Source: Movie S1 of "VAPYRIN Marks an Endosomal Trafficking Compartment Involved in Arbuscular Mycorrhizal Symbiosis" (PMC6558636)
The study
VAPYRIN is a plant protein needed for root cells to accommodate arbuscular mycorrhizal fungi. The authors express fluorescently tagged VAPYRIN in different plants, alone or with markers of subcellular compartments, and also search for proteins that bind it.

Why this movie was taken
It tests whether leaves of Nicotiana benthamiana (a tobacco species) are a usable system for studying VAPYRIN. Leaves were infiltrated with Agrobacterium carrying VAPYRIN-GFP for transient expression, and imaged live 2-5 days later by confocal laser scanning microscopy. No fungus is described in this experiment. Single panel, one channel: green is GFP signal (VAPYRIN-GFP, excited at 488 nm). The printed clock runs from 00:14 to 08:38 over 36 frames; its unit is not stated, but the spacing fits minutes:seconds, about 14.4 s per frame. No scale bar. The last frame is only partly scanned (top quarter), so its black area is missing data.

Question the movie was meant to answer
Where in the leaf cells is the VAPYRIN-GFP signal, and does its distribution change over time or stay the same?

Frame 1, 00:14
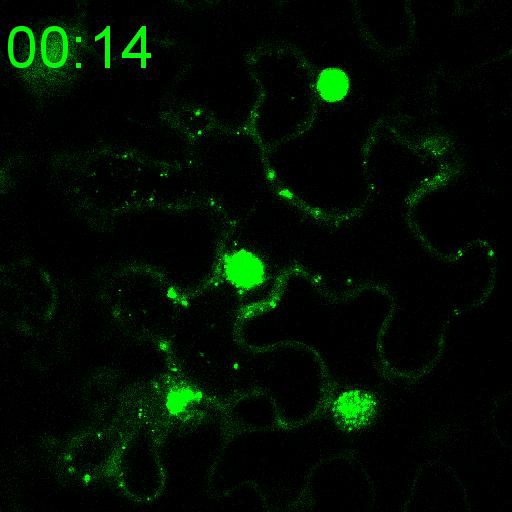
The cells are leaf epidermal pavement cells of *N. benthamiana*, interlocked by lobed margins. A large central vacuole fills most of each cell and presses the cytoplasm into a thin layer against the wall, where actin-myosin streaming normally carries organelles. VAPYRIN combines an MSP domain, related to that of membrane-tethering VAP proteins, with ankyrin repeats, both suited to protein binding. In roots it is needed to admit arbuscular mycorrhizal fungi; here no fungus is described, so the movie asks where the protein goes, and whether it moves, in cells without its usual partner.

VAPYRIN-GFP now occupies several pools. A weak diffuse pool traces the lobed cell outlines, as expected for peripheral cytoplasm, while the dark interiors fit vacuoles. Discrete puncta of varied size sit mostly along that layer, some in clusters. Large, rounded, very bright bodies beside it are probably nuclei, although there is no nuclear marker and saturation hides their interiors; one is grainier, and another is irregular and could be a nucleus with adjoining cytoplasm or an aggregate. The puncta could be vesicles, other small compartments or overexpression aggregates. Neighbouring cells differ in brightness, as is typical of transient expression. One frame cannot show whether any pool moves.

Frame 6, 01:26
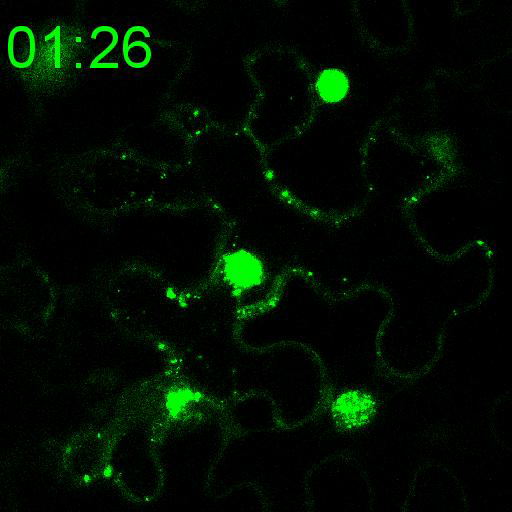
VAPYRIN-GFP puncta behave in two ways over these 72 seconds: many stay put while others move or are replaced. In the upper-left lobe the same small puncta, including close pairs, keep their spacing throughout, as do the three largest on the curved margin above the central bright body. These are probably tethered or sit in slack cytoplasm. On the far margin of the large lobed cell, by contrast, one of two neighbouring puncta travels along the cell edge from 00:43 and by 01:12 has closed more than half the gap to its stationary partner. Elsewhere, the lone punctum between the central and irregular bodies is gone by the next scan, the dots beside the irregular body rearrange, and a bright punctum emerges by 00:57 from thickened cytoplasm between two lower lobes, then persists and brightens.

Such local turnover alongside fixed neighbours argues against tissue drift. The stepwise path along the margin fits carriage along actin by myosin or in streaming cytoplasm. For puncta that simply vanish, passage through the optical plane, or movement too fast for 14-second sampling, would look the same. The diffuse peripheral pool and the large bodies barely change, so the overall distribution holds while individual puncta move within it.

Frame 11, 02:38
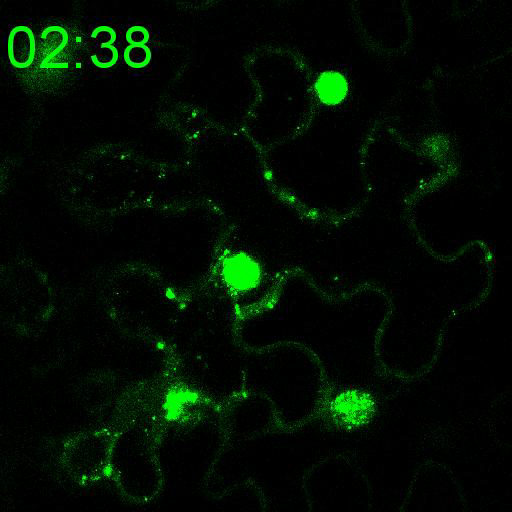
Cytoplasmic movement keeps repositioning some VAPYRIN-GFP puncta, and the pace varies from place to place within the epidermis. At the far margin of the large lobed cell, the travelling punctum closes on its neighbour until, by 02:24, the pair can no longer be told apart; they may have fused or merely overlap. Right of the central body, another punctum steps over the margin crest toward that body between 01:26 and 02:09, and a lone punctum farther out creeps the same way. Such stepwise travel is harder to explain by passage through the optical plane. Beside the central body, by contrast, bright puncta appear at 01:40 and 02:24 and are gone one scan later, fitting faster transport or focal passage. On the curved margin above, the middle of three large puncta loosens and dims from 01:55 while the outer two hold.

Above the small lower lobe, a thin thread shifts sideways against the slight tissue drift and acquires a bright punctum at its base. It is probably a transvacuolar strand, which actin would normally support and remodel.

The cluster next to the irregular body largely disperses, and that body changes outline slightly, leaning towards adjoining cytoplasm or an aggregate over a simple nucleus. The upper-left lobe's puncta hold their arrangement, and the diffuse pool and the rounded bodies persist.

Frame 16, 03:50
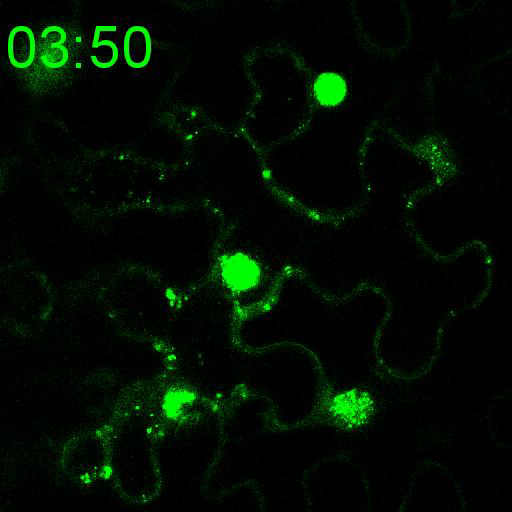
Cytoplasmic transport is now gathering VAPYRIN-GFP puncta in some places while others stay anchored. One punctum, clear from 03:07 in the cell right of the central body, steps along the margin toward that body over four scans, by the same route an earlier punctum took. The lone punctum that had lain off this margin disappears as it arrives, so the two may be one particle. This directed travel supports movement along actin or in streaming cytoplasm over focal passage. By contrast, the upper-left lobe's puncta keep their spacing.

Around the irregular body, an extension gives way to separate puncta, others cluster below it, and a short chain forms in the cytoplasm above; the earlier dispersal was temporary. The presumed transvacuolar strand fades by 03:36, so its cytoplasm has probably retracted or left focus, while puncta remain at its base.

In the upper-right cell, a hazy patch broadens and becomes speckled, most strongly at 03:36. Of the puncta on the adjoining margin, one stays just below the patch and a small group steps away along the cell edge. Puncta-rich cytoplasm probably moved into this corner or into focus; new aggregation is possible. The rounded bodies and diffuse pool persist, so redistribution stays local.

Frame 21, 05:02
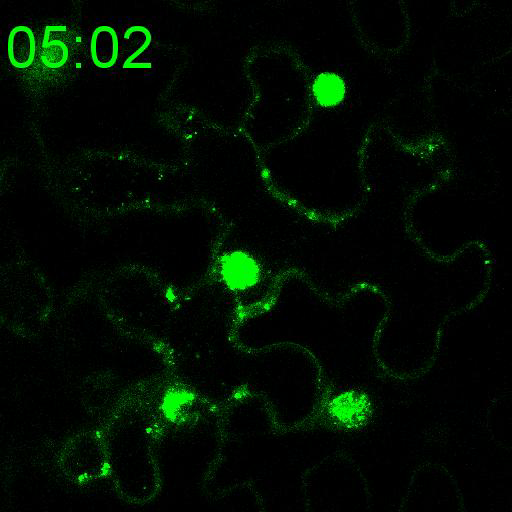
Streaming cytoplasm probably continues to redistribute VAPYRIN-GFP locally, and accumulations come apart as readily as they form. The speckled patch in the upper-right corner narrows over successive scans into a thin band of puncta along the margin. As it thins, one punctum travels away down the cell edge until 04:19 and then stalls and fades, while another parks just below the patch. This weakens the earlier option of new stable aggregation and fits a passing pocket of puncta-rich cytoplasm, though a focal shift could contribute.

The chain above the irregular body breaks into smaller, fainter puncta, while the cluster to the right of that body and the one left of the central body look more compact. Along the margin right of the central body, the punctum at the nearer bend fades as a bright patch builds at the next crest from 04:33. That punctum had been travelling toward the central body, so it was probably not the source of a patch farther out.

In the upper-left lobe, nearly all puncta hold their arrangement, and one at its far end brightens by 04:19 and then stays put, consistent with tethering or slack cytoplasm. The rounded bodies and diffuse peripheral pool persist.

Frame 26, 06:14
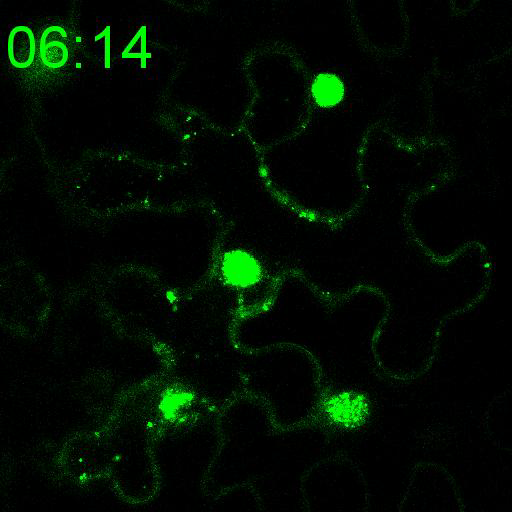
Streaming cytoplasm keeps dismantling VAPYRIN-GFP accumulations and building others, and another gathering step can be followed. On the curved margin above the central body, a punctum creeps along the cell edge over several scans toward its brighter neighbour, forming a tight cluster by 06:00, while a punctum farther up the same margin hardly moves. Short, directed steps beside a stationary neighbour fit intermittent transport along actin or uneven flow; whether the clustered puncta fuse or only crowd together is unresolved.

The compact cluster right of the irregular body breaks up from 05:45 as a punctum appears in the dark interior above it, brightest at 06:00 and replaced by a faint thread at 06:14. Part of the cluster has probably moved out along a re-forming transvacuolar strand. The bright patch on the margin crest also fades, so neither was a stable aggregate. Between the two lower lobes, the bright accumulation present since the first minute splits at 05:16: one punctum leaves the margin and creeps into the lobe's dark interior, and the thread along that side disappears.

The upper-left lobe's puncta stay largely fixed, and the cluster left of the central body persists. The rounded bodies and diffuse peripheral pool also remain, so overall localization is stable.

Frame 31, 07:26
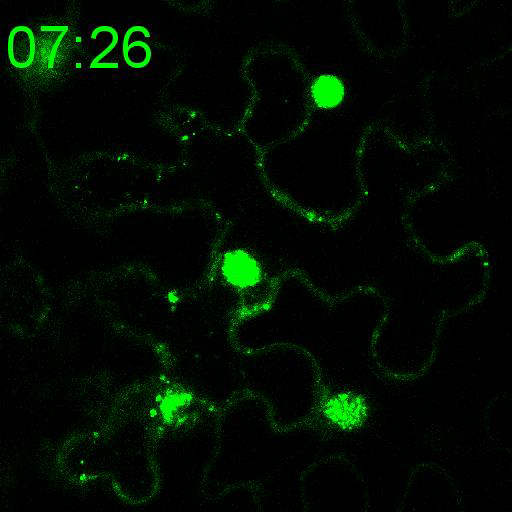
Cytoplasmic transport is now carrying a VAPYRIN-GFP punctum toward the irregular body. The punctum that left the margin between the lower lobes creeps through the lobe's dark interior until 06:43, then jumps about halfway to the body by 06:57 and comes up beside it by 07:12 and 07:26 in progressively shorter steps, leaving its earlier positions empty. This is probably one particle switching from a slow to a fast state, as actin-myosin transport along a strand or thin cytoplasmic layer would allow, although its identity across the large jump is inferred. Further puncta collect along that side of the body and above it, so a surrounding pool is exchanging with nearby cytoplasm.

On the curved margin above the central body, the bright patch spreads and fades to a small punctum by 06:57, while the cluster farther along tightens. Signal meanwhile builds at the far-right crest, clearly from 06:43, beside a punctum that stays put; cytoplasm has probably thickened there.

The upper-left lobe's puncta keep their arrangement, with one group brightening. The rounded bodies, including the grainy one, and the peripheral pool persist.

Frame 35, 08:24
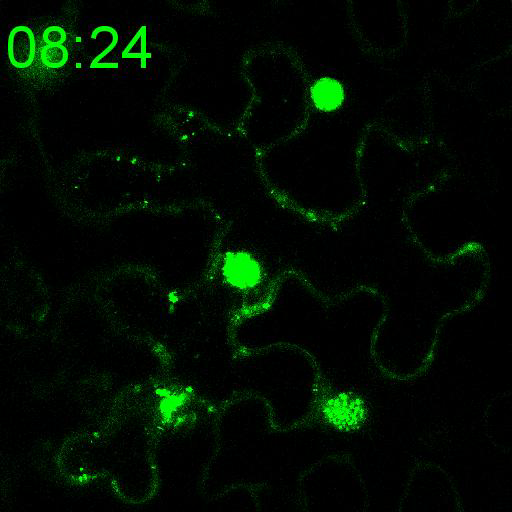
Cytoplasmic transport can briefly mobilise even VAPYRIN-GFP puncta that had looked anchored. On the upper edge of the upper-left lobe, a tight group separates into two puncta between 07:26 and 07:40, and the pair then holds its new spacing through 08:24 while neighbouring puncta barely move. A single step followed by a pause fits reversible attachment to actin or another anchor, so "fixed" there means long pauses rather than permanent tethering.

The uppermost rounded body, probably a nucleus, also slides along the cell margin by about a tenth of its diameter by 08:09, while the lobe outline beside it does not follow. Nuclei in plant cells are normally moved by the actin-myosin system, so this agrees with active cytoplasm, though it does not show the motor.

Around the irregular body, puncta along its outer side disappear as the bright mass draws into a more angular shape with short extensions. They probably joined it or crowded against it, which again favours an aggregate or compartment cluster over a simple nucleus. In the small lower lobe, a few puncta become a denser group by 08:24.

At the far-right crest, signal concentrates while the previously stationary punctum beside it dims in place and is lost by 08:24, probably by dispersal or loss of focus. The diffuse pool and rounded bodies remain.

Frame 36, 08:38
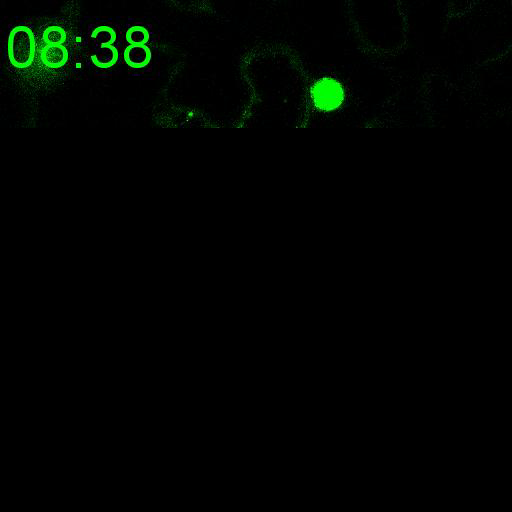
VAPYRIN-GFP shows no clear redistribution in the part of the epidermis scanned here. The uppermost rounded body, probably a nucleus, keeps its shape, brightness and new position on the margin, and the diffuse pool still outlines the neighbouring lobe. A bright punctum in the cytoplasm to the left of that lobe holds its place, consistent with tethering or a transport pause. The irregular body and the other large bodies lie in the unscanned area, so their state at this moment is unknown.

Over the whole movie, these leaf cells maintain the same VAPYRIN-GFP pools (diffuse peripheral signal, puncta and large bright bodies) while individual puncta pause, move, cluster and separate, and one probable nucleus slides by about a third of its diameter along the cell margin. Intermittent actin-myosin transport or streaming probably drives both. No fungus is described here, so puncta formation apparently does not require one, but without markers the movie cannot identify their compartment or exclude overexpression effects.

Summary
In these leaf epidermal cells, a large vacuole confines the cytoplasm to a thin layer along the lobed walls, and VAPYRIN-GFP occupies that layer as a diffuse pool with discrete puncta. It also fills large bright bodies, probably nuclei in the rounded cases. All three pools are present at 00:14 and persist through 08:24; 08:38 covers only the top quarter.

Within this stable pattern, puncta exchange locally. Many in the upper-left lobe hold their spacing for minutes, whereas one closes on a stationary neighbour along the far margin (00:43–02:24), two in turn step along the margin toward the central body (01:26–02:09, 03:07–03:50), and another joins a brighter neighbour on the curved margin by 06:00. Accumulations come and go: the upper-right patch is most speckled at 03:36, thins to a band by 05:02 and is nearly gone by 06:28. A punctum formed between the lower lobes in the first minute leaves the margin at 05:16, speeds up after 06:43 and reaches the irregular body by 07:26, where puncta then join or crowd against the mass. The uppermost rounded body slides about a third of its diameter along the cell margin. Intermittent actin-myosin transport or streaming probably drives this, although focal passage explains some disappearances.

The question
The movie answers partly. VAPYRIN-GFP lies in peripheral cytoplasm, in puncta mostly within that layer, and in large bright bodies, while the vacuoles appear dark. The frames at 00:14, 02:38, 05:02 and 07:26 show that this overall distribution stays the same. Individual puncta nevertheless change position, as the sequences at 00:43–02:24, 03:07–03:50, 05:02–06:00 and 06:43–07:26 show best. The movie therefore supports a stable pattern with mobile puncta over about eight minutes. Nuclear, cytoplasmic and static or sometimes mobile punctate pools are also known from mycorrhizal roots [PMC9445082], so the pattern here is plausible. The movie does not identify the punctate compartment, prove that the large bodies are nuclei, or show whether GFP alone would look similar. In the study's co-expression movies, most VAPYRIN puncta lie on or beside RabA5d-marked ones and fewer coincide with MEMB12, but those movies carry no single-label control. Most of the field is missing at 08:38.

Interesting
1. Many puncta in the upper-left lobe stay put while others travel. VAPYRIN's VAP-related domain could tether them to membrane, or the cytoplasm there may be slack. Long pauses are also normal: organelles in this leaf tissue spend only 2–7% of their time in linear motion, and even foreign inclusion bodies can move like organelles, so motion alone does not separate vesicles from aggregates [PMC13680970]. The difference in motion is well supported; its cause is a guess. Faster imaging with ER, plasma-membrane and actin markers, plus latrunculin, could separate these.

2. The irregular body changes outline and gains and loses surrounding puncta, most clearly between 05:02 and 08:24. It may be a compartment cluster or an aggregate that exchanges material, possibly beside a nucleus. Confidence is moderate for exchange and low for identity. Z-stacks with a nuclear marker, photobleaching and lower expression would test it.

3. One rounded body stays grainy from 00:14 to 08:24 while two others look uniform. Its grain pattern matches from scan to scan but is largely rearranged within about four minutes later in the movie. If it is a nucleus, VAPYRIN may form nuclear subdomains that move, or the nucleus may be turning or shifting in focus; saturation may hide the same texture in the others, and a packed cluster of mobile puncta is also possible. The grain and its rearrangement are clear, their meaning uncertain. Unsaturated imaging with DNA and nuclear-speckle markers, and a GFP-only control, would help.

